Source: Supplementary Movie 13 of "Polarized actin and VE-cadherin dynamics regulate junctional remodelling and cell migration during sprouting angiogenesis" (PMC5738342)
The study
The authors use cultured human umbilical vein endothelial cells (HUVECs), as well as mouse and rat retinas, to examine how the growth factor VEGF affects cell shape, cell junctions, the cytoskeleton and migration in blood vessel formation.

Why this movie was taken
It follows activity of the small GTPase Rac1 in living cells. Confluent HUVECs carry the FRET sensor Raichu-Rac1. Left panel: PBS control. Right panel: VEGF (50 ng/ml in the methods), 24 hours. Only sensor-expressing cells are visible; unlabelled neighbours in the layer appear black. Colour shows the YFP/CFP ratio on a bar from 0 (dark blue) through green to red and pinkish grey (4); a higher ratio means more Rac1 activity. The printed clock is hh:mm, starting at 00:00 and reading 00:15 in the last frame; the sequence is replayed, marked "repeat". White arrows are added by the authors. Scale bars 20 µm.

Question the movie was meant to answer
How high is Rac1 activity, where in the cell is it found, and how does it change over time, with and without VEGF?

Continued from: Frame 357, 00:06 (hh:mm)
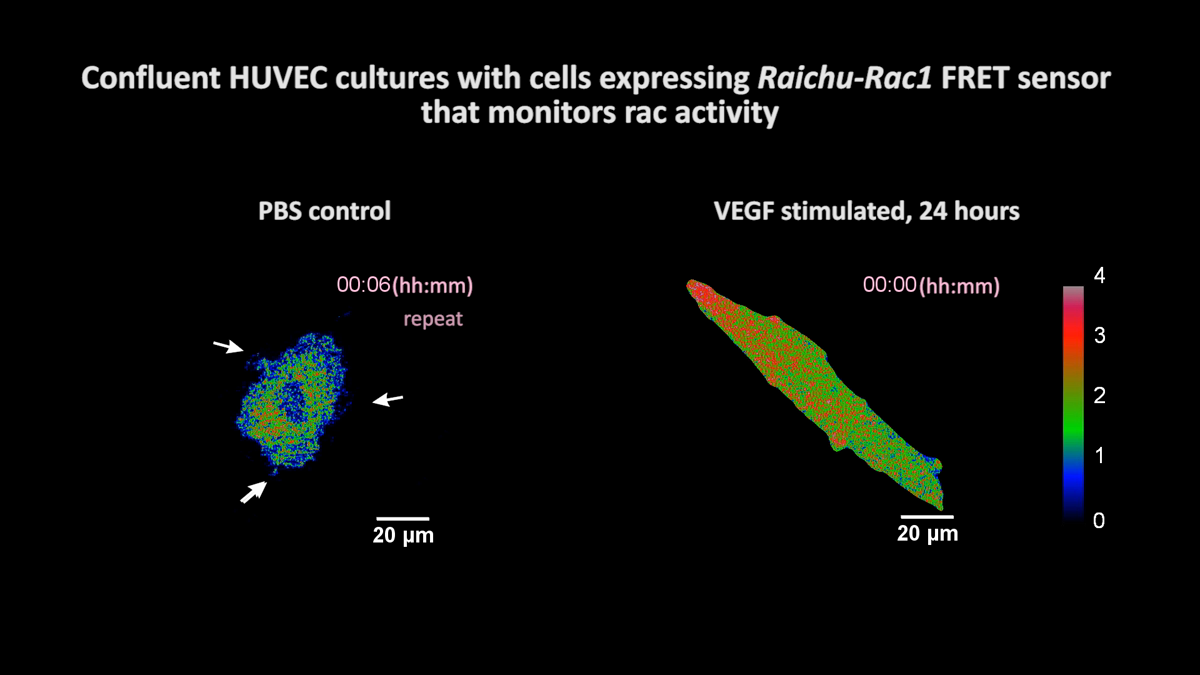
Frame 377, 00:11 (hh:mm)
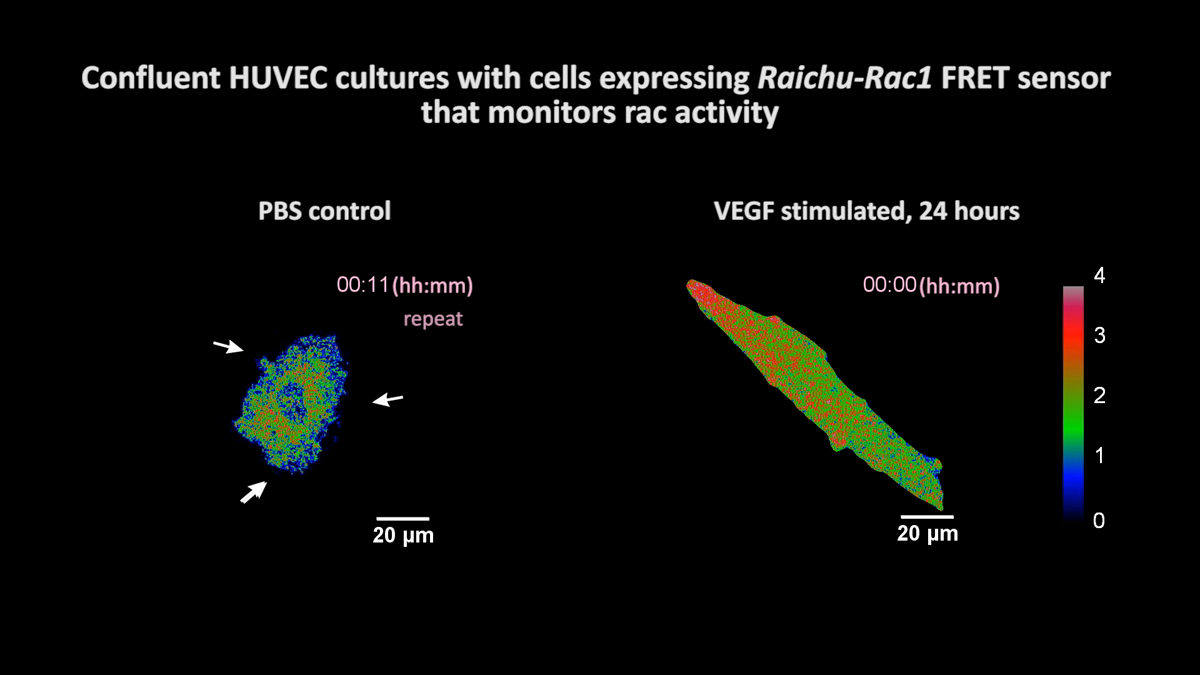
The unstimulated cell's edge activity peaks briefly at about 00:09 and then subsides, without any site becoming a front. At the marked flank, faint signal lies 2–3 µm out from 00:06 to 00:08, reaches roughly 8 µm as a low-ratio spur at 00:09, shrinks to about 2 µm at 00:10 and is gone by 00:11. The authors' arrow points at this spur. The side process also reaches farther out at 00:08–00:09, then shortens to a stub by 00:11, and the spot beyond the marked end lasts from 00:06 to 00:10 before disappearing.

These are probably small, unstable protrusions that lack the sustained Rac1 input needed to grow. The weak signal before and after the spur supports a real structure lasting a few minutes, but its sudden reach at 00:09 coincides with stray specks away from the cell and with a rise in ratio over the whole cell, so changing detection probably exaggerates it. The spur reads below 1, while the side process reaches about 1–2, still below the perinuclear peaks.

The VEGF cell is still held at 00:00.

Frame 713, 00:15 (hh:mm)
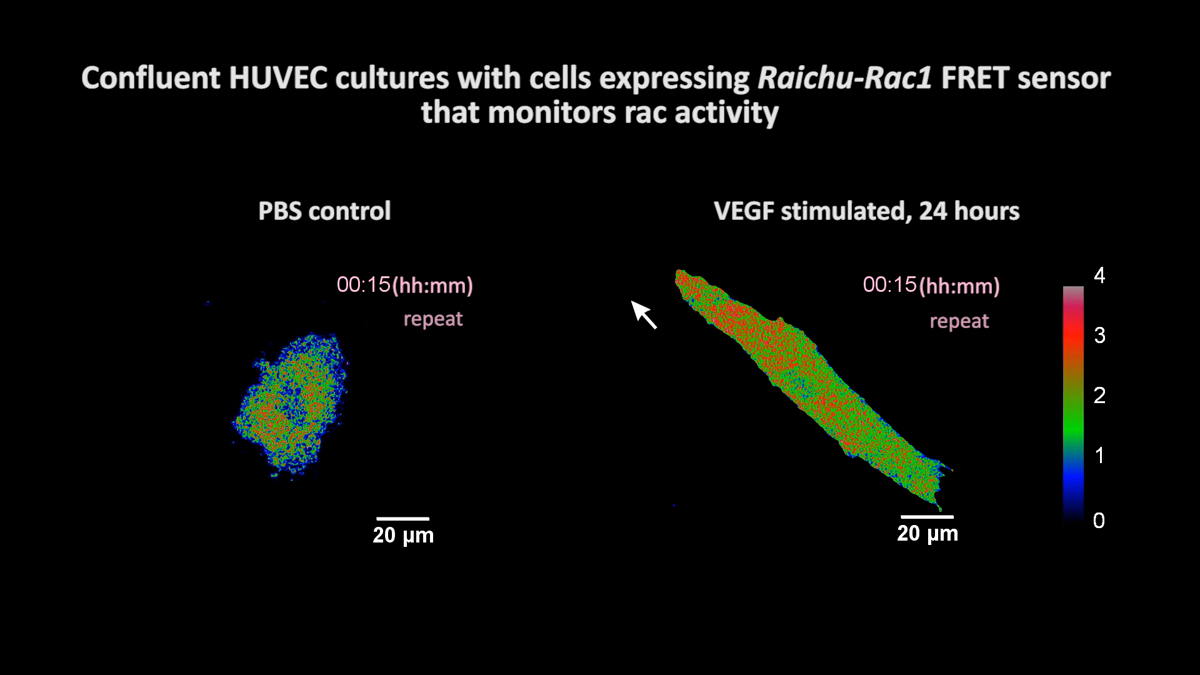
The VEGF-stimulated cell finally shows its dynamics: it pushes out its high-Rac1 tip by about 6 µm in 15 minutes, so this tip is a front. The same minutes are replayed five times. The end opposite the front gives way first, its body edge pulling in 2–3 µm by about 00:04 and little more later. From about 00:03 to 00:08 the tapered tip broadens from roughly 8–9 to 12 µm, and from 00:05 to 00:11 it extends by about 5 µm before slowing. The flanks and the tail's thin strand stay put, so stage drift is not the cause, and the cell mostly lengthens rather than moving as a whole. That strand is probably a retraction fibre; threads at the other rear corner repeatedly reach past the cell's original edge, so they may be new extensions.

Rac1 activity stays higher in the front half throughout, but the tip's own peak fades in steps, from about 3 to 2.7 by 00:04 and to about 2.2 by 00:12, and thereafter the highest spot alternates between the tip and about 25 µm behind it. In other cells, Rac1-GTP rises before a protrusion and is lowest when the edge moves fastest [PMC8942371]. The whole cell's ratio falls only about 5%, so bleaching alone does not explain the fading. From about 00:11 a low-ratio patch also clears in the mid-body, about 60 µm behind the tip, probably the nucleus.

The control shows no comparable directed extension.

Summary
Active, GTP-bound Rac1 drives branched actin assembly at membranes, so where exchange factors outweigh GAPs helps decide whether a cell builds one front or only probes its surroundings. The unstimulated cell does the latter. From 00:00 to 00:15 it stays compact, about 50 µm long, with low Rac1 activity and no dominant pole. Its ratio is level until 00:08, steps up slightly at about 00:09 everywhere, including the probable nucleus, and then holds. Its margin shifts only a few micrometres, with small, faint extensions that come and go at three marked sites; the largest, about 8 µm at one flank, peaks at 00:09. Every replay repeats one recording.

After 24 hours of VEGF, the other cell is about 130 µm long, with high Rac1 activity strongest at one tip. Its rear body edge pulls in 2–3 µm first, mostly by 00:04. The tip then broadens and extends about 6 µm, mainly between 00:05 and 00:11, while the flanks and a thin tail strand stay in place. The cell therefore lengthens at an established front more than it moves as a whole. Rac1 probably supports frontal protrusion; contraction of the rear is not measured here.

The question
The movie answers for one cell per condition. The PBS cell's ratio is mostly 0.5–2, averaging about 1, highest in the cytoplasm flanking the nucleus and mostly below 1 at the edge; after 00:09 many central spots reach 2–2.5. The VEGF cell averages about 2, with about 3 at the tip and 1.5–1.8 toward the rear. Over time its front half stays higher than its rear half at every minute, about 2.1–2.3 against 1.8–1.9, but the tip's peak fades from about 3 to 2.2 while the tip extends, and from 00:12 the front half is nearly even. Level, polarity and timing are clear for these two cells. They cannot establish VEGF as the cause.

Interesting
First, the VEGF cell's tip loses its Rac1 peak while it protrudes. In other cells Rac1-GTP rises before protrusion and reaches a low point at maximal edge speed, and this low point restricts the protrusion [PMC8942371], so the tip may be nearing the end of a protrusion cycle. I am confident of the fading, which far exceeds the roughly 5% fall of the whole cell, but unsure of its cause. Longer, faster ratio imaging with an actin or paxillin marker, plus a binding-dead sensor, would test this.

Second, the VEGF cell's rear carries two kinds of thread. One keeps its tip in place while the body behind it withdraws, as a retraction fibre would. Threads at the other corner appear at 00:01, 00:08 and again from about 00:11, reaching several micrometres past the original edge, so simple retraction does not explain them. They could be new filopodia or tethers to neighbours through VE-cadherin. Labelling VE-cadherin and paxillin would separate these, and inhibiting ROCK would test whether contraction drives withdrawal.

Third, the control cell's small extensions recur at separate sites without a visible Rac1 peak. They may be junction-associated lamellipodia, which elsewhere measure 1–5 µm and form over about 5 minutes [PMC7815704], or signal near the detection threshold. My confidence is low, because the largest coincides with a change in ratio over the whole cell. A membrane marker with labelled neighbours would show whether they are real, and acute Rac1 inhibition whether they need Rac1.

